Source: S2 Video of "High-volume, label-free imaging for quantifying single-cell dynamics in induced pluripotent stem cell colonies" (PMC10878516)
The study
The authors build neural-network (U-Net) tools that find nuclei and mitoses in phase contrast images of human induced pluripotent stem cell (iPSC) colonies without a label, and link them over time to follow single cells and their progeny.

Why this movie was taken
It shows the tracking output on one dataset (exp0). Greyscale is Zernike phase contrast (10X/0.3 objective, stitched fields). Coloured objects are nuclei inferred from the phase image by the 2D U-Net and then tracked; colour is an identity, not a fluorescent signal: an object keeping its colour from frame to frame is one track. The cells are probably the WTC-11-derived mEGFP-HIST1H2BJ line, on Matrigel, but the caption does not name the line; no GFP is shown. Single panel; the printed clock (h:min) runs from 00:00 to 19:58. Images were typically taken every 2 min; many movie frames look like repeats. Scale bar 250 µm. No drug treatment is stated.

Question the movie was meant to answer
Can individual nuclei in unlabelled colonies be detected and followed over many hours, and how do the cells and colonies behave in that time?

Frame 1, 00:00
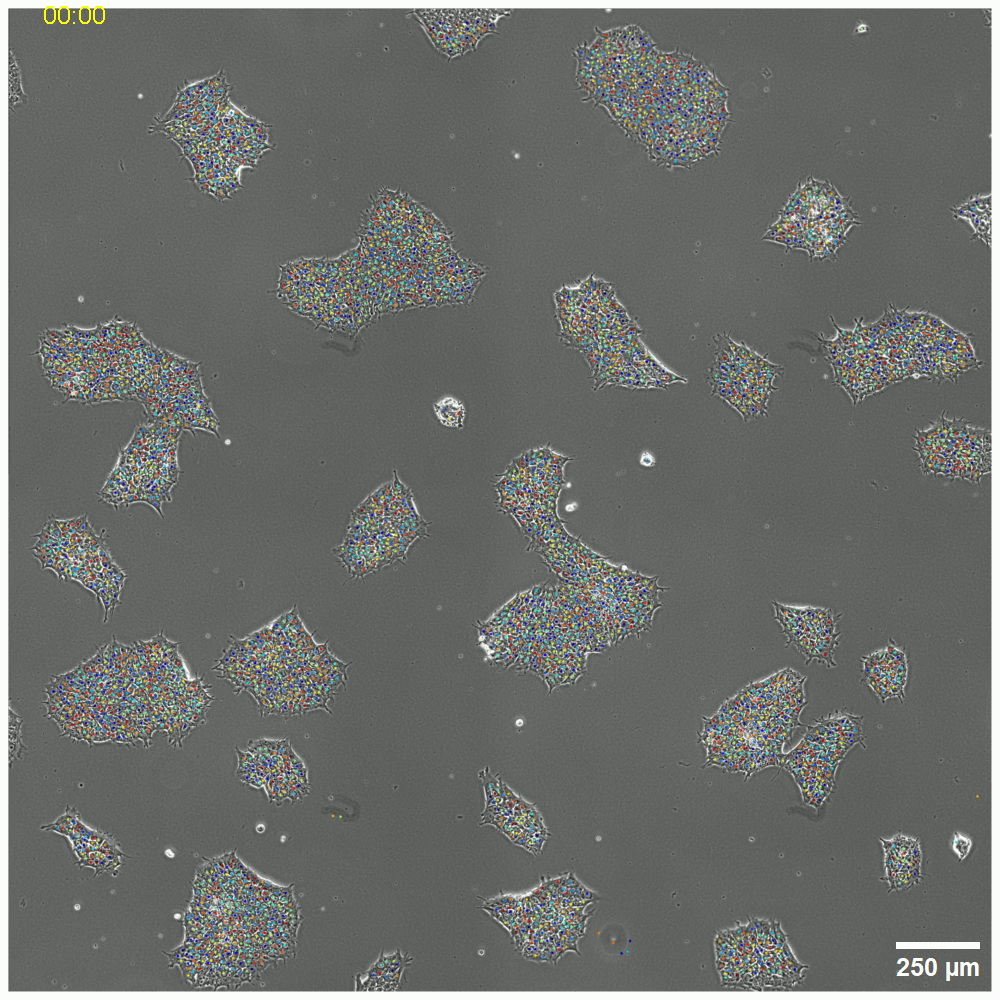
Human induced pluripotent stem cells grow here as separate epithelial colonies, each a sheet of tightly packed cells. In such cells, E-cadherin junctions couple neighbours through their actin cortices, while integrins grip the Matrigel beneath. Pluripotent cells usually cycle fast, roughly once a day or less, with a short G1, so a colony should expand by division from within and by crawling at its rim. Following inferred nuclei for 20 hours tests whether individual cells and their daughters can be traced through that crowding without a label.

At the start the colonies are attached and already contain tens to hundreds of cells, with wide bare substrate between them. Rim cells extend pointed protrusions onto the Matrigel, whereas some concave margins are smooth and bright-edged, probably held taut by actomyosin between adhesion points. Several colonies are bilobed or joined by narrow bridges, which suggests that neighbouring clumps have merged, although one frame cannot exclude a colony stretching apart. A few compact, phase-bright clusters stand alone, probably poorly spread or dying cells. Nuclei are detected throughout most colonies, but a few detections lie on debris outside any colony, so not every object is a cell. Division and movement cannot be judged yet.

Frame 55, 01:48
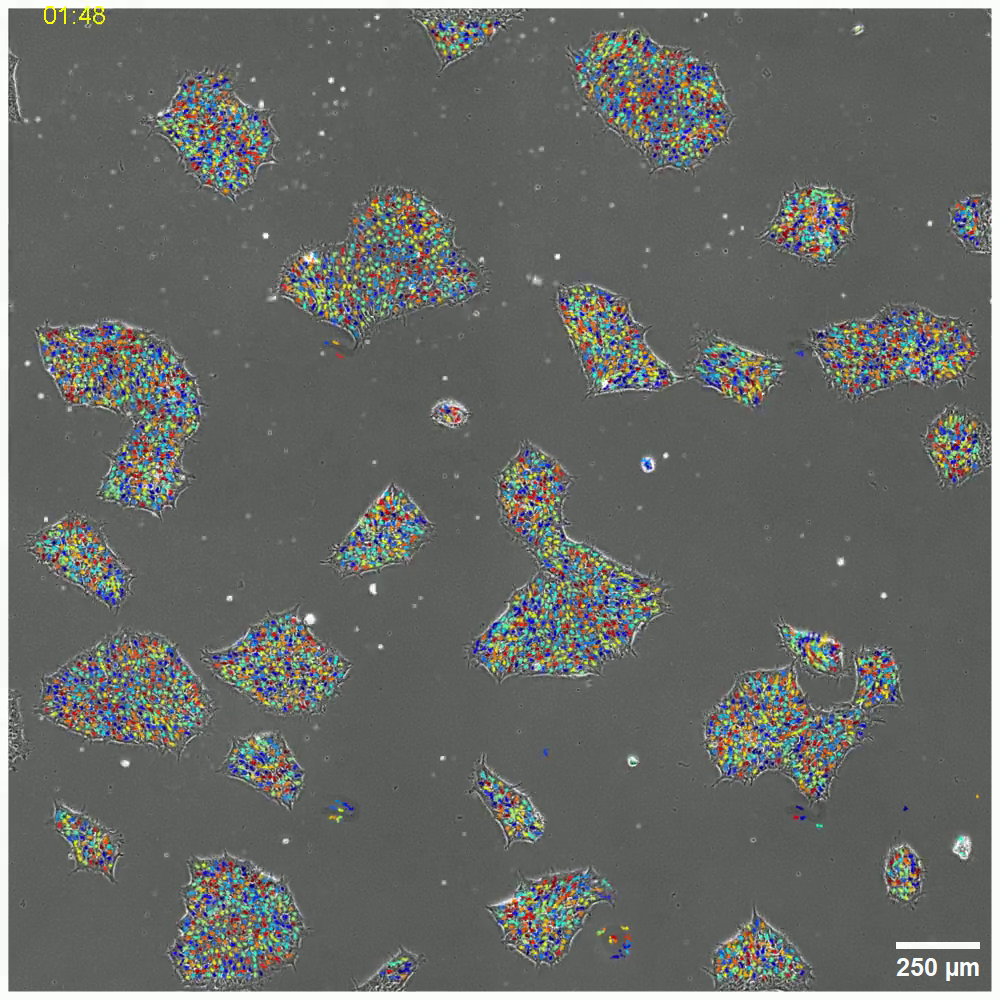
Rim cells are crawling across bare Matrigel and joining colonies faster than the colonies visibly grow. At the two-lobed colony, the cleft between lobes fills with cells and the narrow join becomes a broad one. A small neighbour then closes a gap of several cell diameters within about 1.5 h, leaving a smooth concave margin between the joined sheets. Elsewhere, two colonies make first contact through a thin bridge, and the smaller one elongates along that line. Rac- and Arp2/3-driven protrusions probably make the contact, then new E-cadherin junctions let actomyosin pull the sheets together.

The thickening bridges favour merging over the tearing apart considered earlier. Several bright concave edges have also filled in, so those margins were not held fixed; edge contraction or crawling could close them.

Larger colonies barely change in area, so rearrangement dominates; divisions cannot be resolved at this scale. The fuller nuclear objects reflect detection, not nuclear growth, and some still mark debris.

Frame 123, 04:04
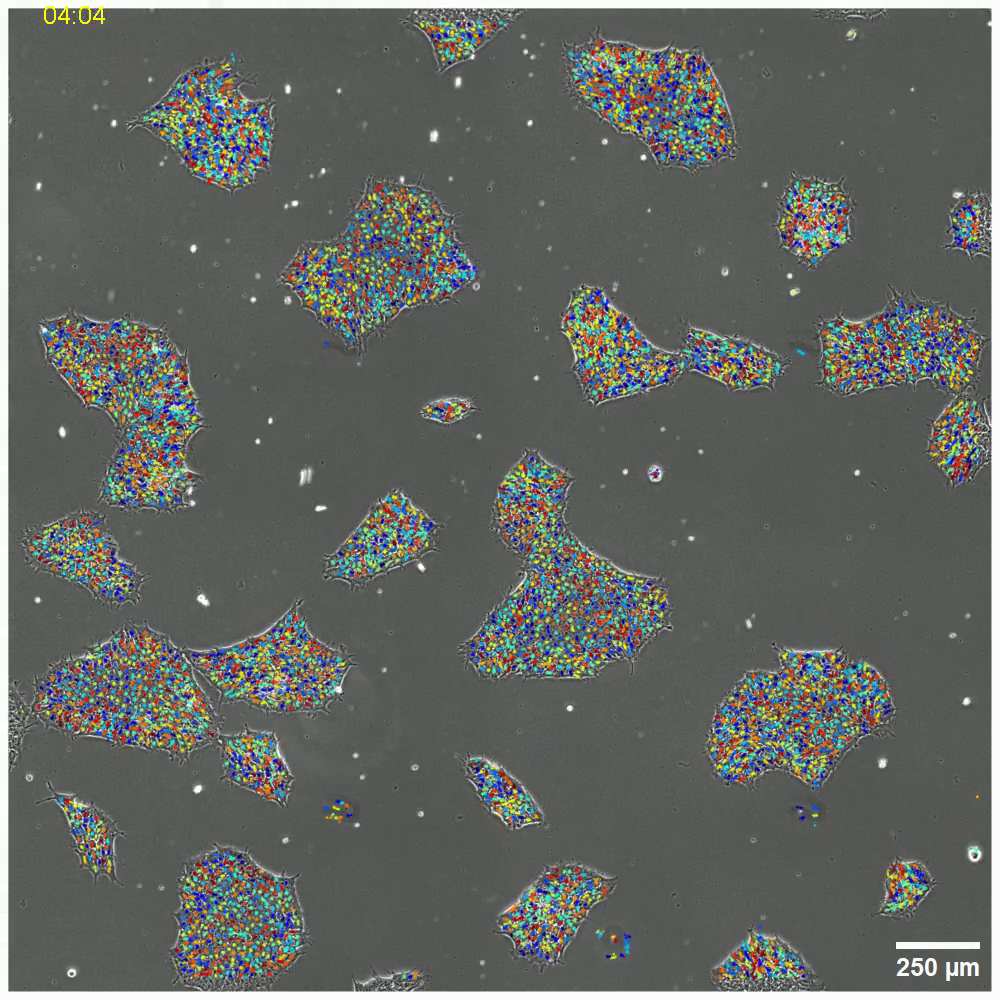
The rim cells turn partial contacts into continuous epithelium. In the three-lobed group, the small colony swings onto its neighbours and encloses the bare bay as a hole by about 02:34. The hole, initially several cell diameters wide, has nearly sealed by 02:56, and by 04:04 the outer clefts have largely filled to leave one broad sheet. The hole's smooth, bright rim suggests an actomyosin purse string, but crawling could also close it. Wounds in other epithelia use both.

Two side-by-side colonies now touch, pulled out toward each other with taut concave edges, and a smaller one reaches the same group by a thin tip. Contact does not guarantee quick fusion: the earlier thin bridge stays narrow for over two hours while its smaller colony stretches along it, probably because pull is balanced by adhesion to Matrigel.

One compact cluster I called poorly spread or dying has elongated into a pointed, attached group, so it is probably viable; a smaller one stays round.

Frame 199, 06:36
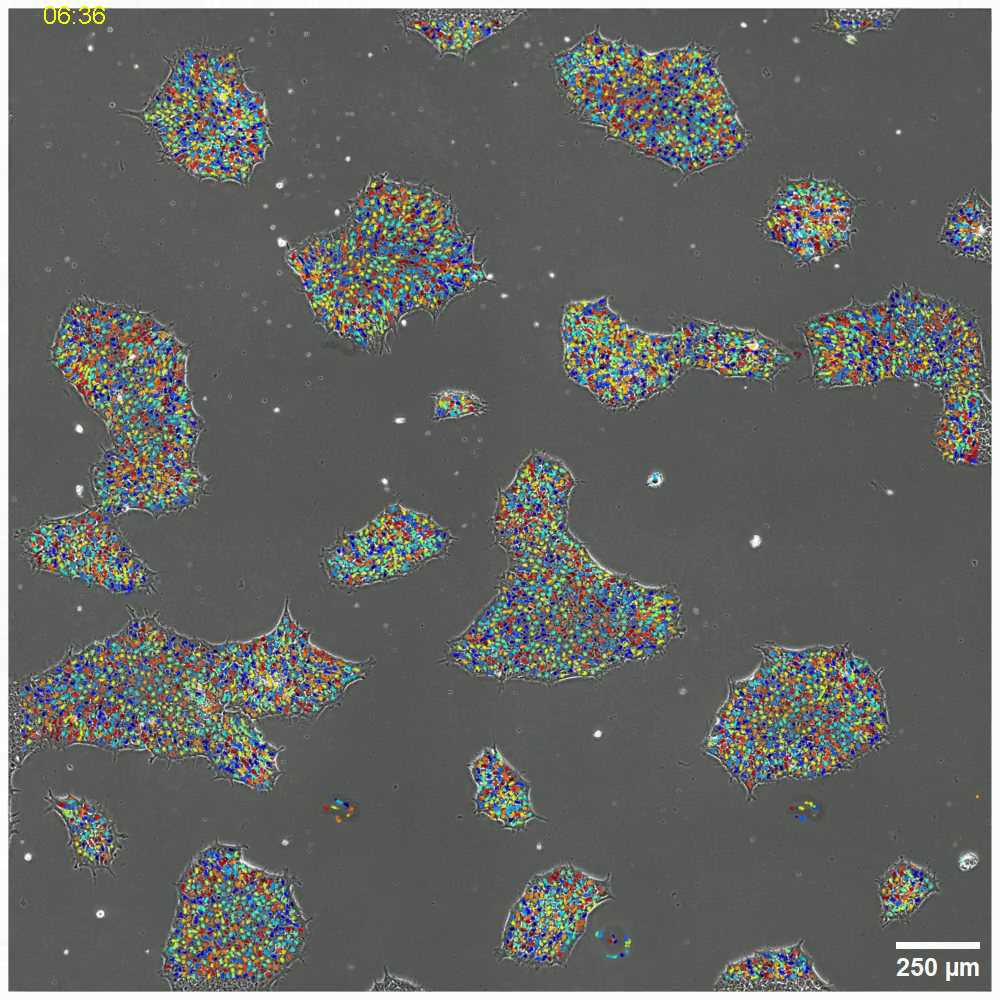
The colonies are zipping first contacts into continuous epithelium. The two side-by-side colonies seal along their shared edge between about 04:30 and 05:20, starting where they already touched. The smaller neighbour joins from below, leaving a bay that narrows to a slit by 06:36, while cells on the far side meet another sheet. Each new cadherin contact probably brings the next rim cells within reach. Phase-bright patches near the seam may be cells crowded and thickened as the sheets press together, although rounded mitotic or dying cells would look similar.

The thin bridge that had stalled for hours is now a broad neck, so its delay was temporary. The pair at the field's edge also fuses. A new bridge forms near 05:20 between the long colony and its lower neighbour, but widens little. That neighbour's opposite tip and the large lower group appear to touch by thin processes around 05:20, then part, so a first touch need not become a junction.

The two-lobed colony fills its bay and rounds up without a partner, consistent with cortical tension plus rim crawling. Isolated larger colonies gain roughly 5–17% in area, so growth is now measurable, although merging still changes the layout more.

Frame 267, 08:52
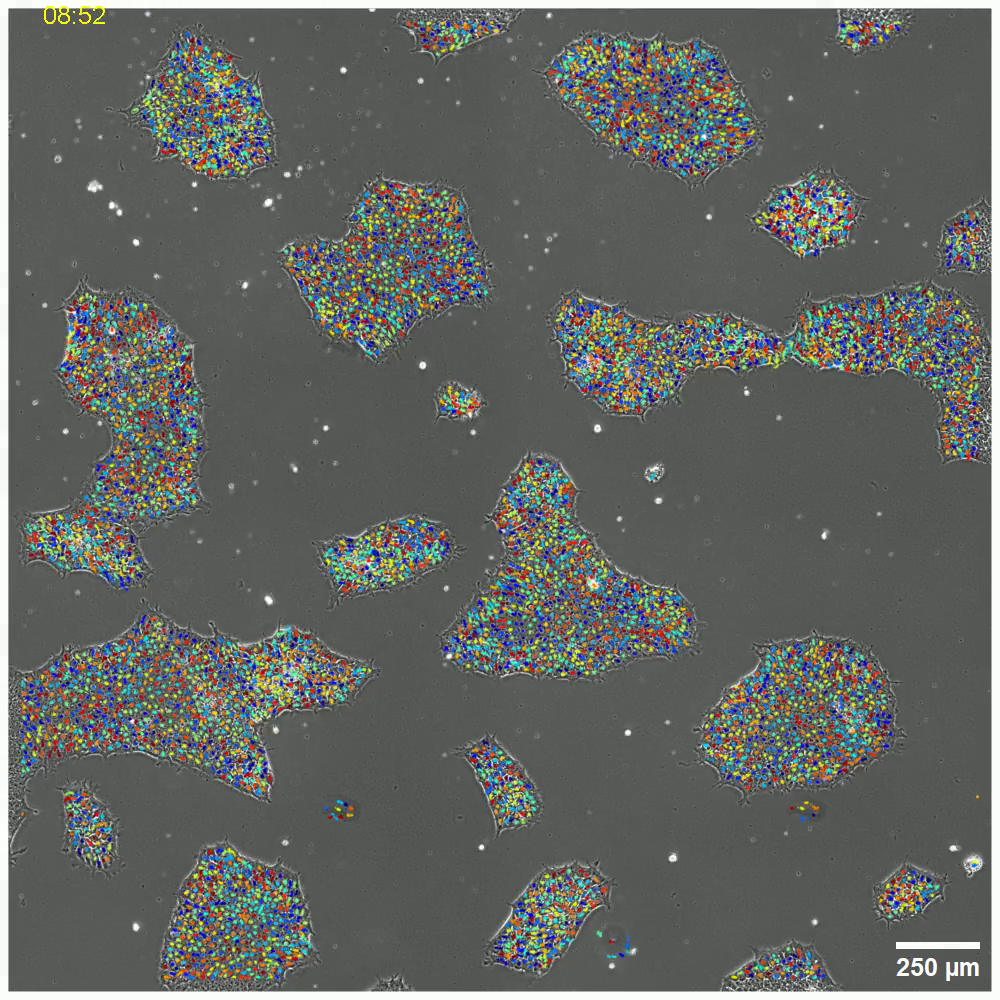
The rim cells of the stretched pair now reach a third colony, linking them into a chain. Their tip approaches the gap until a thin bridge spans it by about 08:06; by 08:52 the bridge is several cells wide, but still a waist. New cadherin junctions probably let the sheets pull on each other, while adhesion to Matrigel limits how fast the neck broadens.

The long colony's once-stalled bridge to its lower neighbour is now a broad join, so that delay was temporary too. In the large lower group, cells fill the slit, completing the seam. Its upper pointed corner, held for hours, draws in by roughly 75 µm between about 07:45 and 08:52. The retreat is steady, about 1 µm per minute, so gradual loss of adhesion under cortical tension fits better than a sudden recoil. Pluripotent colonies are known to anchor their edges through large, stable focal adhesions tied to an actin ring [PMC6802214], the kind of anchor that probably gave way here.

Several unmerged colonies expand by roughly 10–20% and fill shallow margin bays. Division and spreading could both contribute, and area alone cannot separate them.

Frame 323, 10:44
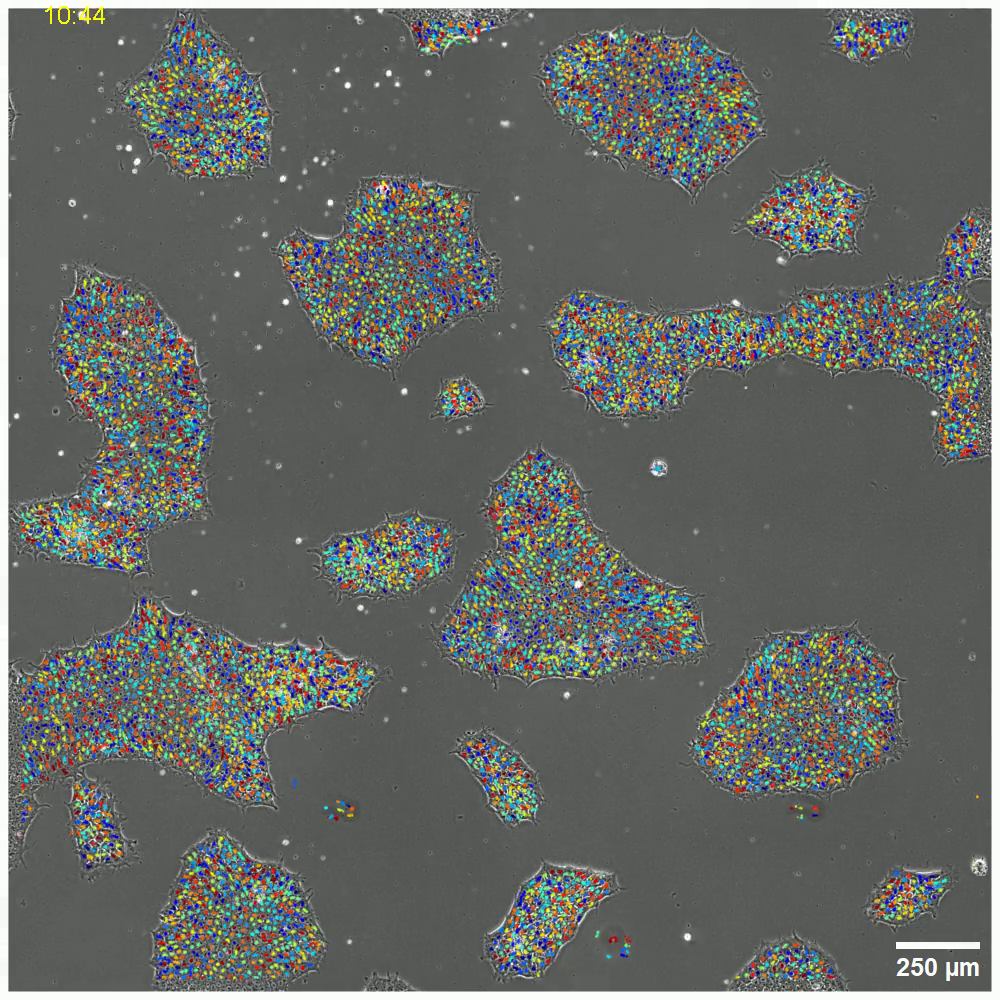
The joined sheets are turning their newest link into continuous epithelium. The chain's several-cell waist broadens steadily, with most of the gain before about 10:06, so this junction matures far faster than the earlier stalled bridge. Probably, cells from both sides crawl into the clefts while tension along the curved margin draws them shut. The colony above the chain's far end now joins it too, leaving a bare hole at the field's edge.

The small colony below the large lower group reaches its underside, making what looks like a narrow first contact. On the group's upper side, a pointed corner advances gradually by tens of micrometres toward the long colony, but the gap stays open because the facing cells shift away.

The oval central colony fills its upper notch without fusing. Unmerged larger colonies gain roughly 12–18% in area in under two hours, whereas the smallest clusters barely grow and two stay round, so they are probably poorly attached or dying.

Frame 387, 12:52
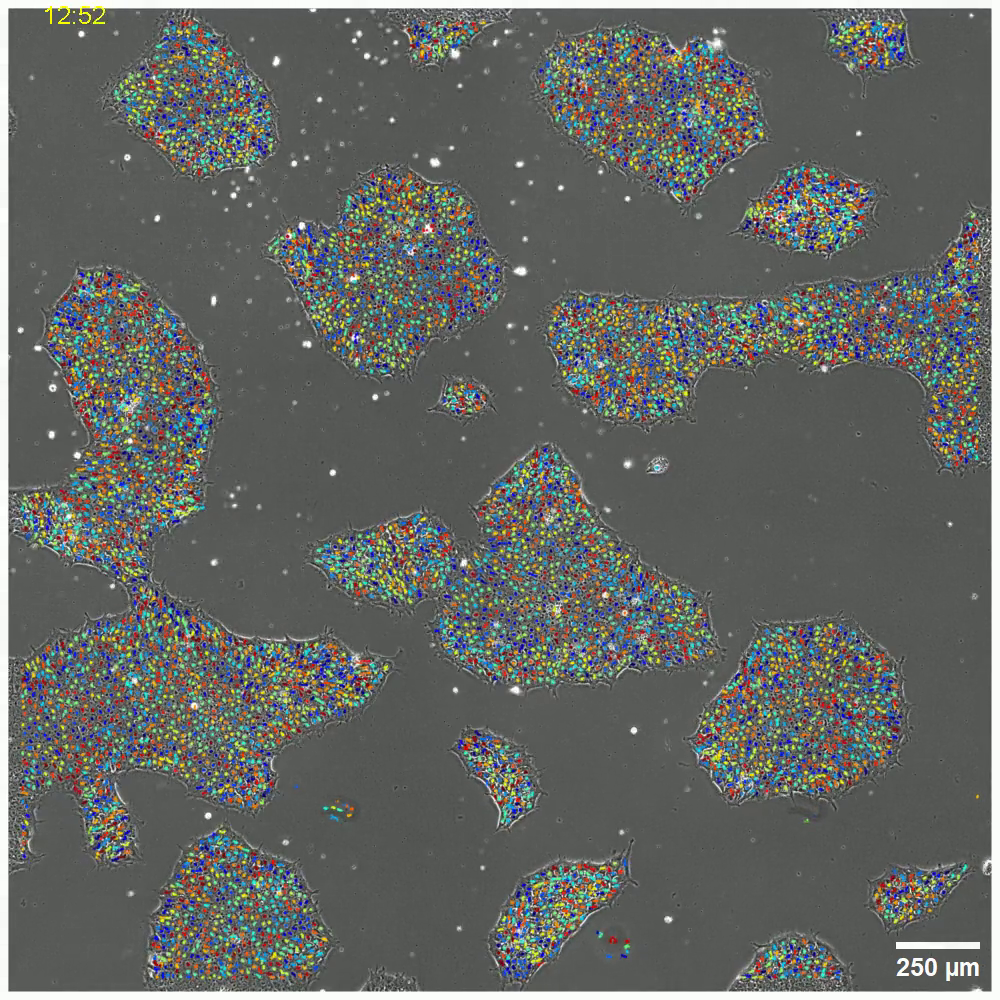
The long colony and the large lower group finally connect, as rim cells at two facing points cross the bare gap. Contact forms between about 11:26 and 11:48, and the thread thickens to a few cells wide by 12:52. Its smooth, concave sides suggest a bridge under tension, with new cadherin junctions probably linking the two actomyosin cortices. The facing cells' earlier withdrawal was therefore only temporary.

The small oval colony also reaches the triangular group around 12:10, and cells broaden that contact within about 40 min, leaving clefts above and below. It begins along a wider front, which probably lets more rim cells join at once than at a point-to-point bridge. The narrow contact beneath the lower group becomes a broad neck, confirming a real junction. In the chain, cells fill the waist into a nearly even band and close the hole at the field's edge.

Detections beneath the large rounded colony mostly vanish while a dark smudge persists, supporting debris rather than cell loss.

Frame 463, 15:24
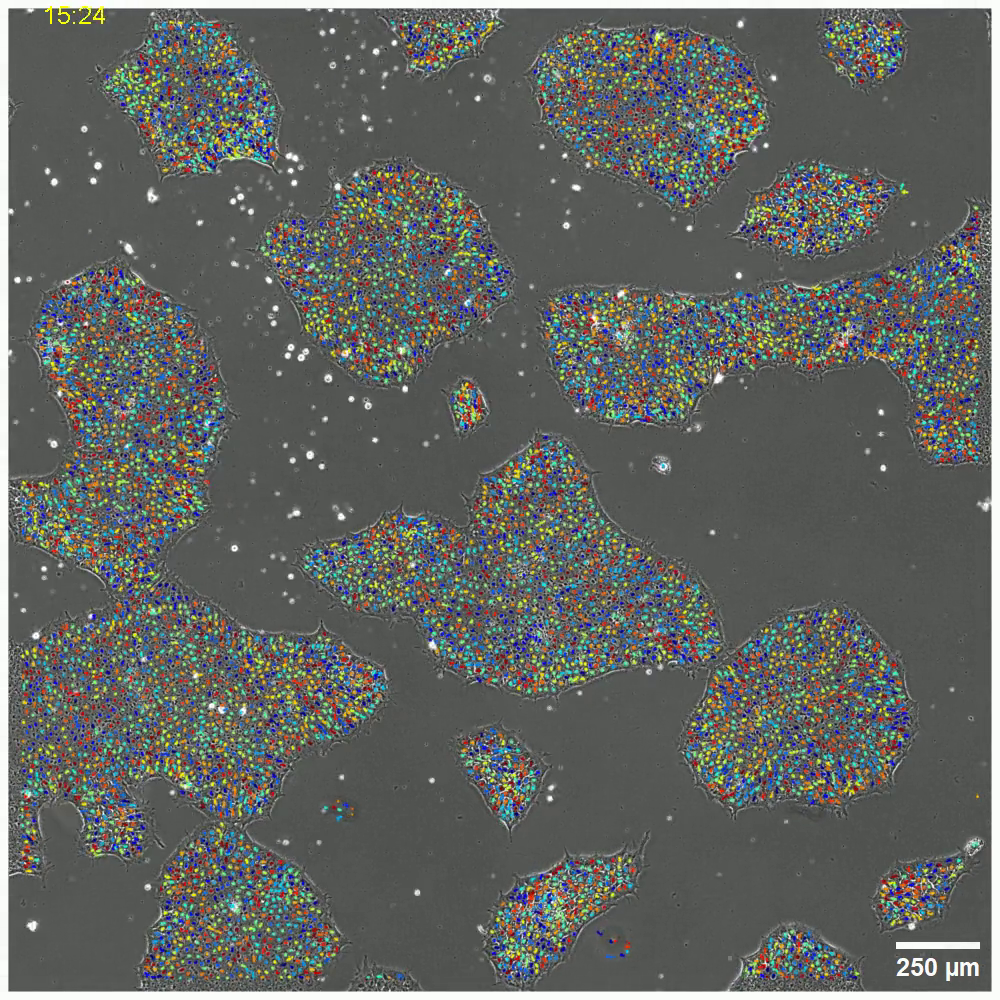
The rim cells are consolidating recent contacts and starting new ones. The thread joining the long colony to the large lower group broadens gradually into a neck many cells wide, probably as cells crawl into the clefts and add cadherin junctions. The oval colony and triangular group fill their lower cleft, leaving a shallow notch above. By 15:24 the lower group meets the apex of the colony beneath it, while the triangular group's far corner reaches, or nearly reaches, the large rounded colony.

The lower group's pointed lobe blunts as its flanks fill, and the crescent colony fills its hollow to become roughly triangular, so cells remodel margins without fusing too. Unmerged larger colonies gain about 12–16% in area, consistent with proliferation plus spreading.

Phase-bright round bodies between colonies rise gradually, by about a third. Most are in a different place two minutes later, so they are probably loose, dead or shed cells moving in the medium; drift could also have gathered them here. The neighbouring sheets stay intact, so there is no sign of widespread loss.

